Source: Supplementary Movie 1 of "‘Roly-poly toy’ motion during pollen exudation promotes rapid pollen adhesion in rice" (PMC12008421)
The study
The authors re-examine the first minutes after pollen lands on the stigma in rice (Oryza sativa, cultivar Koshihikari). They film pollen grains on the stigma of intact plants and analyse the chemistry of picolitre fluid samples from pollen and stigma by single-cell mass spectrometry.

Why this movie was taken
It is the basic microscopic record of pollination under normal conditions. The top half of the lemma was removed from a spikelet still attached to the plant, before self-pollination, and pollen was applied by tapping dehiscing anthers with the fingers. Single view through a digital microscope (Hirox KH-8700) at 26 °C and 70% relative humidity. No stain or fluorescent marker is described; the colours are the ordinary appearance of the tissue. The stigma is seen against a dark background; pollen grains are the round bodies that arrive on it. Scale bar 200 µm, printed at lower right. No clock is printed; the frame interval is not stated, and whether playback is in real time is not confirmed.

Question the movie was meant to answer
How do rice pollen grains look and behave once they are on the stigma, and over what time?

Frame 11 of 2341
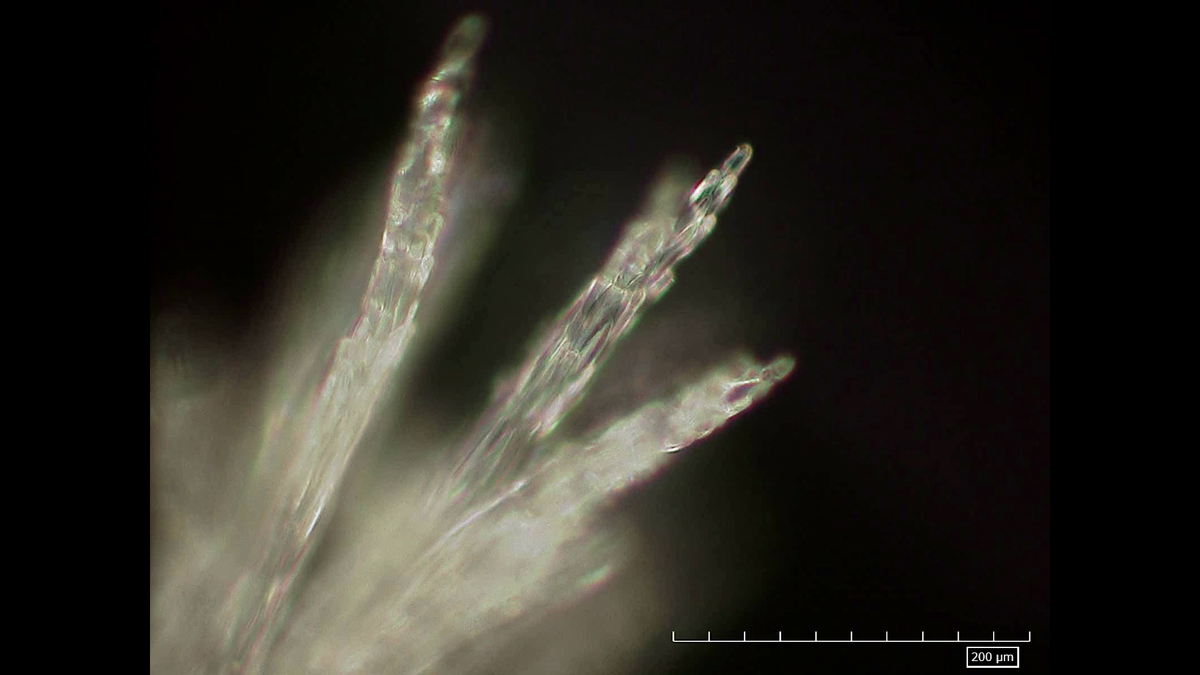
The rice stigma is waiting, unpollinated: its feathery branches reach into the air and no pollen grain sits on any branch in focus. Each branch is a slender shaft of elongated cells joined end to end, whose free tips project as papillae and give the edges their stepped outline, tapering to one or a few cells at the apex. The cells look plump and translucent, with smooth, glistening walls, which suggests that they are turgid and alive, as expected on a spikelet still attached to the plant.

In grasses generally, the stigma is of the dry type, with a thin protein-bearing coat over the cuticle and no pool of free secretion; no fluid film is evident here. A landing grain must therefore draw water from the cells it touches. Rice pollen is shed with two sperm cells already formed, loses viability within minutes, and is known to hydrate and germinate quickly, sending a tube from its single aperture into the branch and on toward the ovule.

The experiment will test how that water and solute exchange unfolds: whether grains change shape, swell or release fluid after contact, and how soon. This bare stigma is the baseline for those changes.

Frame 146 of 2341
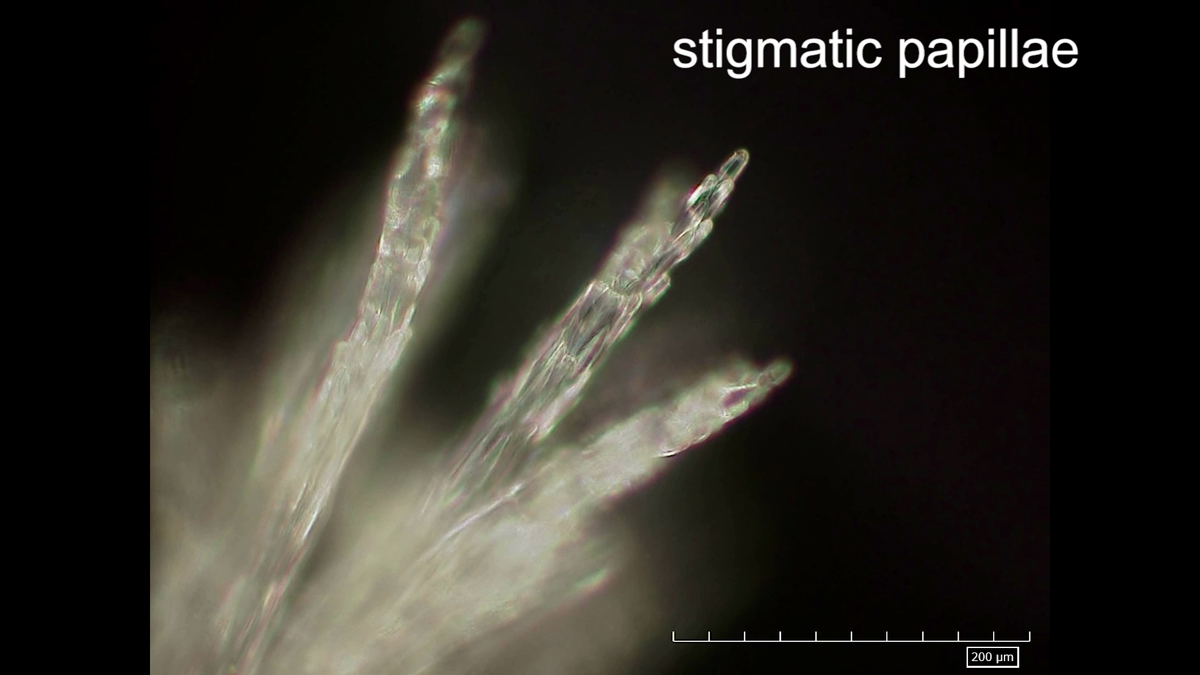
The stigma is still unpollinated and has not visibly changed: no grain has arrived, and the papillate cells keep their outlines right out to the single cell at the branch tip. None has collapsed or wrinkled, and no droplet or film has gathered on the surface. Over this short stretch, then, the exposed cells show no sign of wilting after the lemma was cut, probably because the attached plant keeps supplying them with water. Nor do they visibly release fluid without pollen, although a very thin surface layer would escape this view.

That steadiness makes the baseline useful: a later swelling, shrinkage or appearance of fluid where a grain touches could be linked more confidently to pollen contact. The authors' caption calls these structures "stigmatic papillae", apparently meaning the projecting multicellular branches or their surface cells, a somewhat broader use than the free cell tips I described earlier.

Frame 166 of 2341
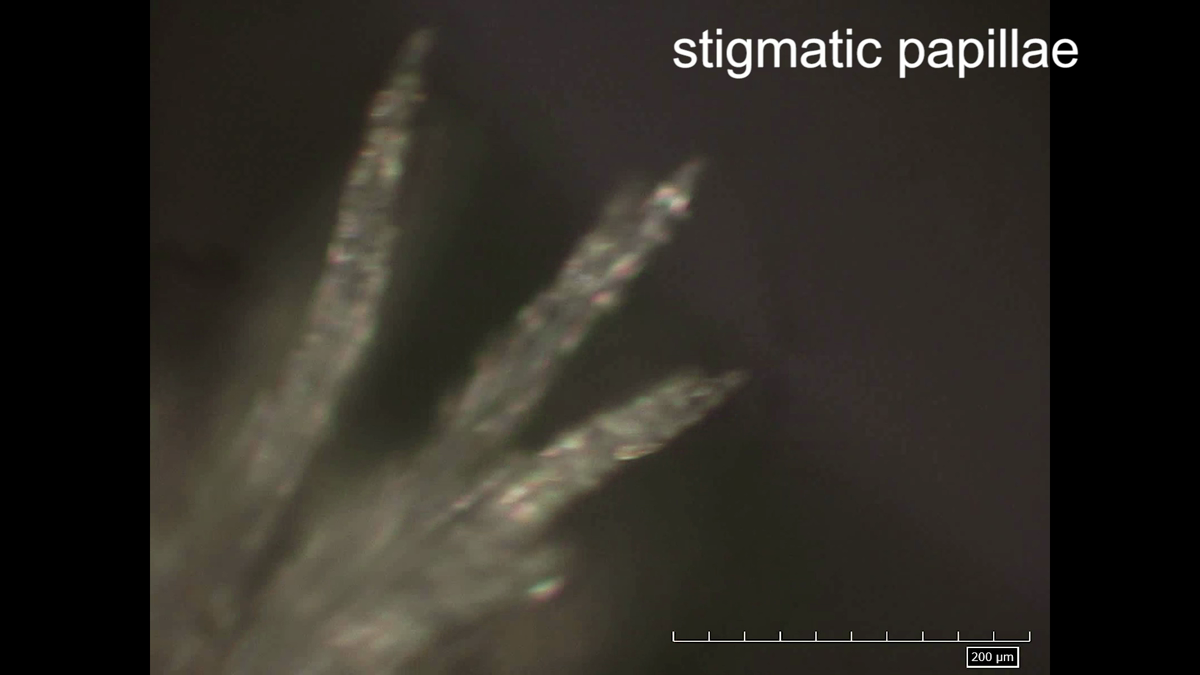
The stigma is still unpollinated, and its cells show no response of their own in this interval. The branches sway back and forth by a few tens of micrometres, but they move as one and keep their spacing and taper, so the whole stigma or spikelet is being jostled; no branch is bending or growing. The dimming and loss of cell outlines affect the stigma while the dark air around it becomes hazier, which points to altered lighting and focus rather than wilting or wetting of the papillae.

My guess is that an anther and fingers are being brought close for the tapping, shading the spikelet and nudging it, though neither can be identified here. No grain is visible on a branch, so the clock for hydration and germination has not visibly started. With the surface blurred, small early contacts or a thin fluid layer could not be judged from this frame.

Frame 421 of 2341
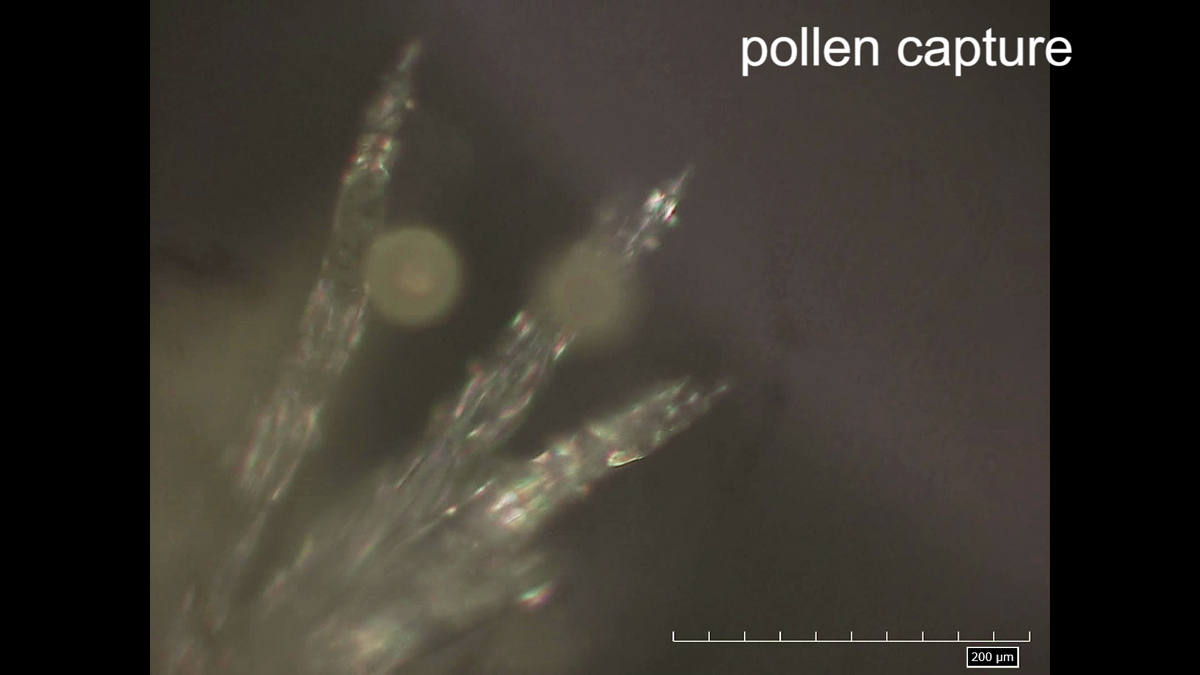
Pollination has begun: two grains have been captured, one on the front of a branch and, about ten frames later, one against the side of its neighbour. Both arrive amid a run of brief veils of haze that dim the whole stigma, which supports my guess that the anther and fingers were passing close. The grains then shifted with the swaying branches by about 25 µm without slipping or rolling, so they have stuck. In dry stigmas generally, the coats of the grain and stigma cell provide this first grip, and here it probably forms on contact.

The grains are round and about 50 µm wide, in line with rice pollen that is shed still well hydrated. The small spot on the sharper grain could be its aperture or merely a reflection. Neither grain has clearly changed size, leaked fluid or sent out a tube, although both lie out of focus. The papillate cells, sharp again, look intact, so the earlier blur was not wilting. Water exchange may already be under way unseen.

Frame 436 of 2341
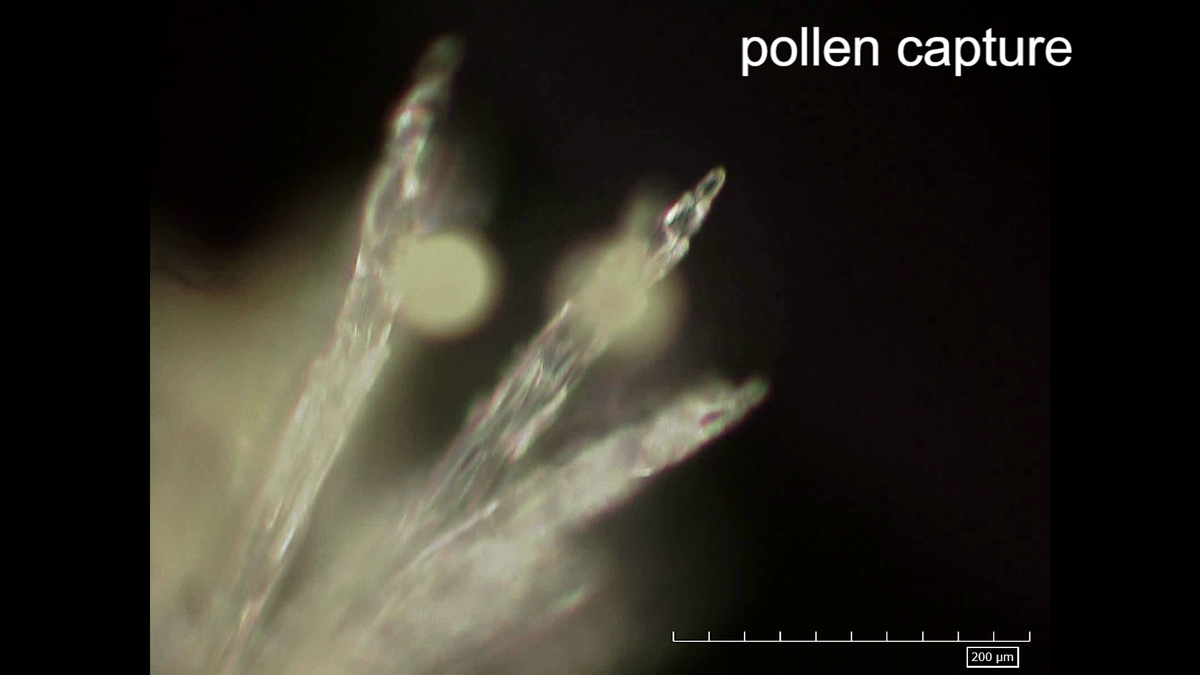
Both captured grains are holding fast, and neither visibly hydrates or germinates over this short interval. Grains and branches shift together by about 20 µm as the stigma drifts, with no slipping or rolling, so the first grip withstands mild movement. Whenever the grain on the side of the branch is sharp, it remains smooth, round and just over 50 µm wide. Its slightly wider, softer edge at the end comes with loss of focus and cannot be counted as swelling.

The central mark on that grain changes with the lighting and stays in the middle of the face turned to us, so it is more likely a lamp reflection from a smooth, taut surface than the rimmed single pore typical of grass pollen. The true pore is unlocated.

I placed the other grain on the front of its branch, but its depth there is uncertain. The papillate cells keep their outlines and no fluid is evident, although slight early water transfer would be invisible here.

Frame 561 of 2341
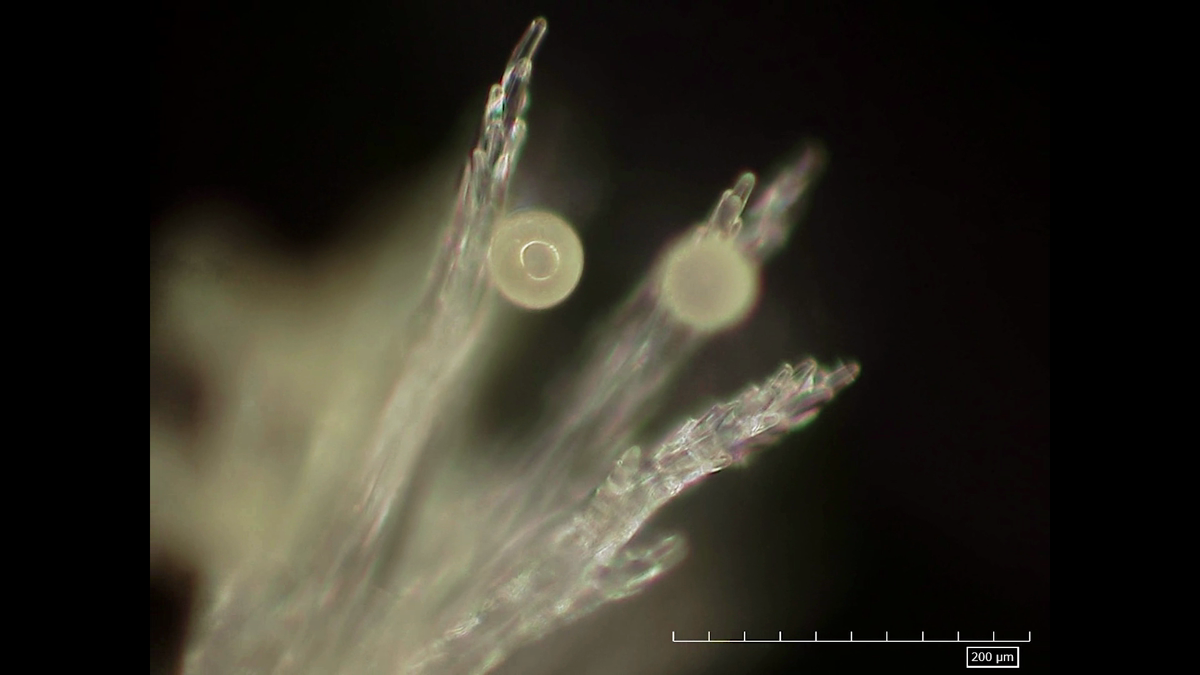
The two captured grains remain attached and intact, with no visible swelling, leakage or tube. As focus reaches each in turn, they have smooth, round outlines about 53–54 µm across, slightly above the earlier estimate made out of focus. Each is probably still turgid, exchanging too little water to alter its shape detectably. The jump into focus could also be an edit, so time since landing is uncertain.

The grain I could not place in depth lies on the near side of its branch: its complete outline covers the shaft, and the sharp tip of a projecting papilla emerges just beside it. Such tips probably help to hold it, but the contact is hidden.

The bright ring on the other grain is about 20 µm wide, much larger than a typical rice pore rim, which fits a lamp reflection from a smooth, taut surface. The papillae still look plump, and no fluid collar is evident.

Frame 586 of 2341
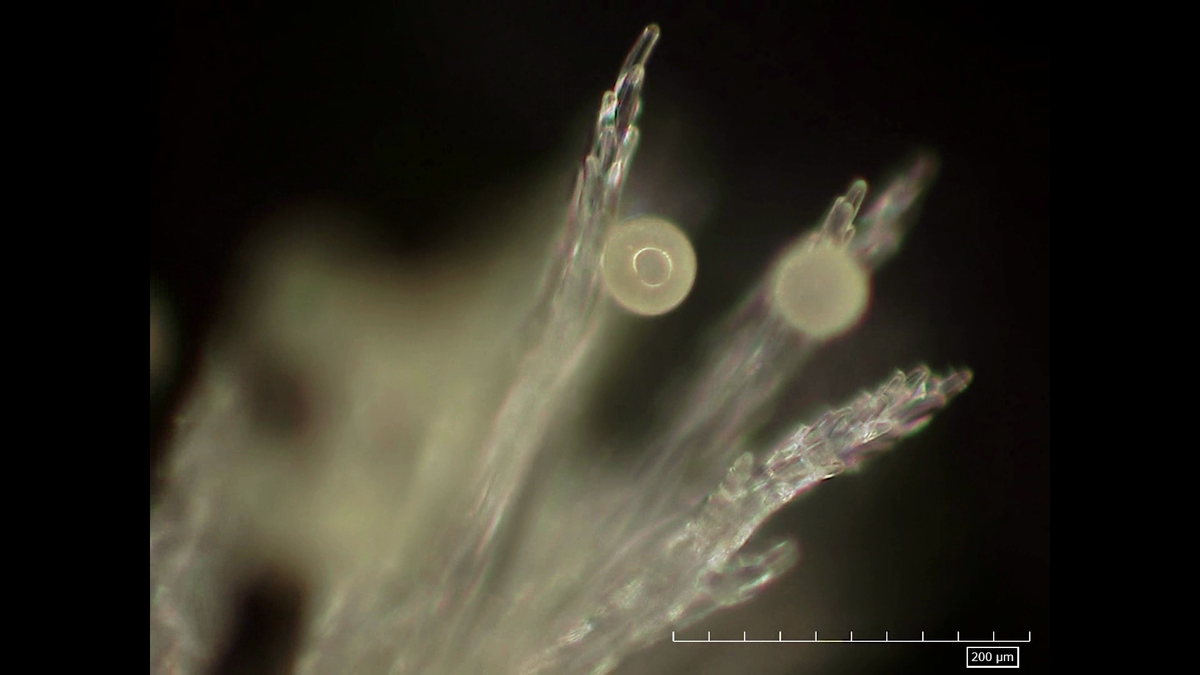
The two captured grains are still in the quiet phase after adhesion, with no visible hydration response or tube. Each remains smooth, round and about 53–54 µm wide, with no flattening or fluid collar where its contact edge can be seen. Any net water movement must therefore be too small to change their outlines detectably.

The grains, all the branches and the blurred tissue behind them shift together by about 65 µm. The whole spikelet or stage has moved, and the stigma itself is not bending or growing. The grains keep their spacing and their positions beside the same papillae, so their attachment holds.

The ring stays near the centre of the first grain, giving no sign of rolling, although a lamp reflection would also stay there. The other grain shows no clear ring, but it lies at a different focus, so my reflection reading remains unproven. Both grains look evenly dense, as expected of starch-filled rice pollen, and the papillae show no visible collapse.

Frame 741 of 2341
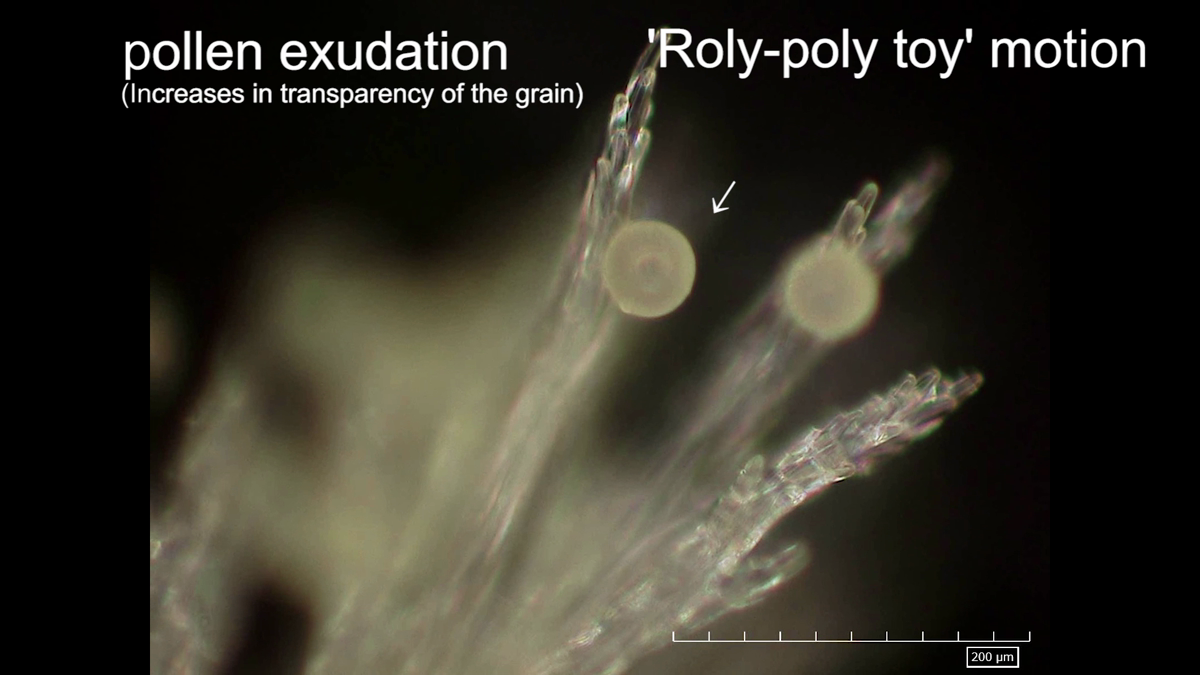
The captured grain on the side of the branch has left its quiet phase: its body first grows darker, and then it snaps toward the branch. Over about 30 frames, roughly 1 s of playback, the light scattered back from the grain falls by about a tenth, while the other grain and the stigma keep their brightness. This supports the authors' caption, exudation with rising transparency; a film of fluid on the wall or a change inside the grain could scatter less light. The grain is still far from clear.

Then, within about 8 frames, it moves 5–6 µm toward its branch while the papillae stay put. The sharp ring vanishes in the same moment. If it is a lamp reflection, the grain has probably shifted in depth or its face has been wetted. So abrupt a pull fits the authors' "roly-poly" motion, perhaps driven by capillary forces from fluid at the contact.

A small bump follows on its lower edge, either the pore or a droplet brought into profile. The grain keeps its width of 54–55 µm, so any volume lost is small. The other grain shows no clear change, so the two are not in step.

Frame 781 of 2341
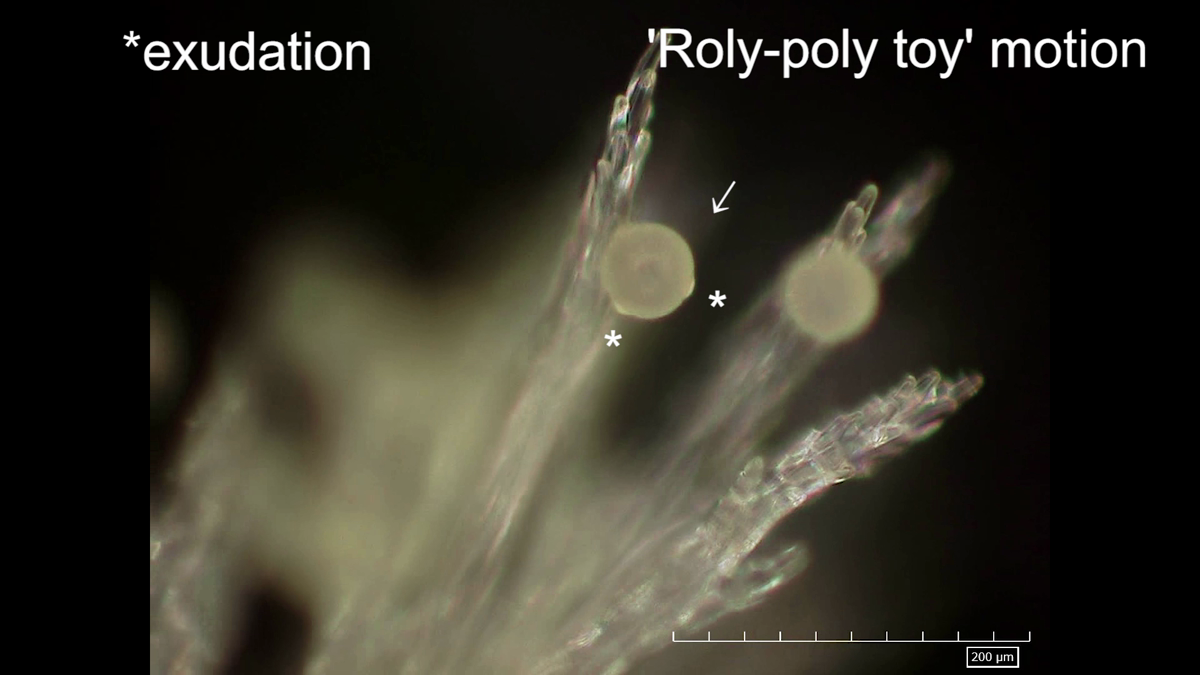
The captured grain on the side of the branch is now probably releasing fluid onto its surface. A second small bump has risen low on its air-facing edge, while the one nearer the branch persists. Rice pollen has a single pore (PMC11130342), so the two cannot both be pores; this shifts my earlier "pore or droplet" choice toward droplets, as the authors' asterisks propose, although one could still mark the pore or a local wall bulge.

The newer bump lies away from the visible contact, which favours a source inside the grain over fluid simply pooling from the papillae. Pressure inside the turgid grain might drive it out, but a film creeping round from the stigma is not excluded.

Each bump is only a few micrometres across, well under 1% of the grain's roughly 80 pL, so the unchanged width is no objection. The body stays darker than before the response, at the same level as just after the jump. Further rocking is not clear, and the other grain remains unchanged.

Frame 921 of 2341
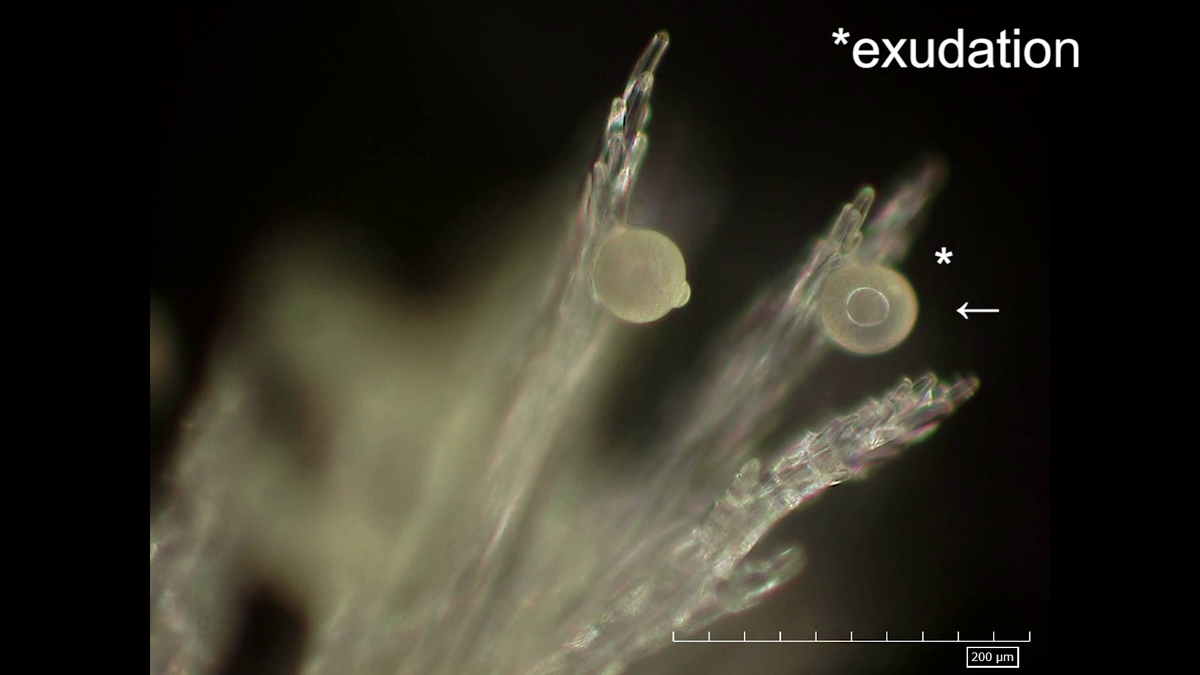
Both captured grains are now responding. The grain on the front of its branch glides about 24 µm toward the open air over some 70 frames, about 2 s of playback, while its papillae stay put, and then it settles. A small bump rises on its outer rim midway and ends as a pale patch just inside that rim, so the grain probably rolls toward us, perhaps as fluid at a hidden contact loosens the first grip and capillary forces re-seat it.

On the side grain, the bump nearer the branch disappears within about 8 frames, just as a thin pale edge appears in the corner between grain and shaft. The droplet has probably merged with fluid at the contact, forming a meniscus. The air-facing bump swells into a smooth dome projecting about 5 µm. Steady growth at one site favours outflow from inside, plausibly through the pore, although a bulging pore wall or an emerging tube tip could look similar.

The side grain also starts to shrink, narrowing by 2–3%, as net water loss would predict. The moved grain now shows the same central ring, favouring a lamp reflection, and its body looks darker, as the transparency reading predicts, but focus may contribute.

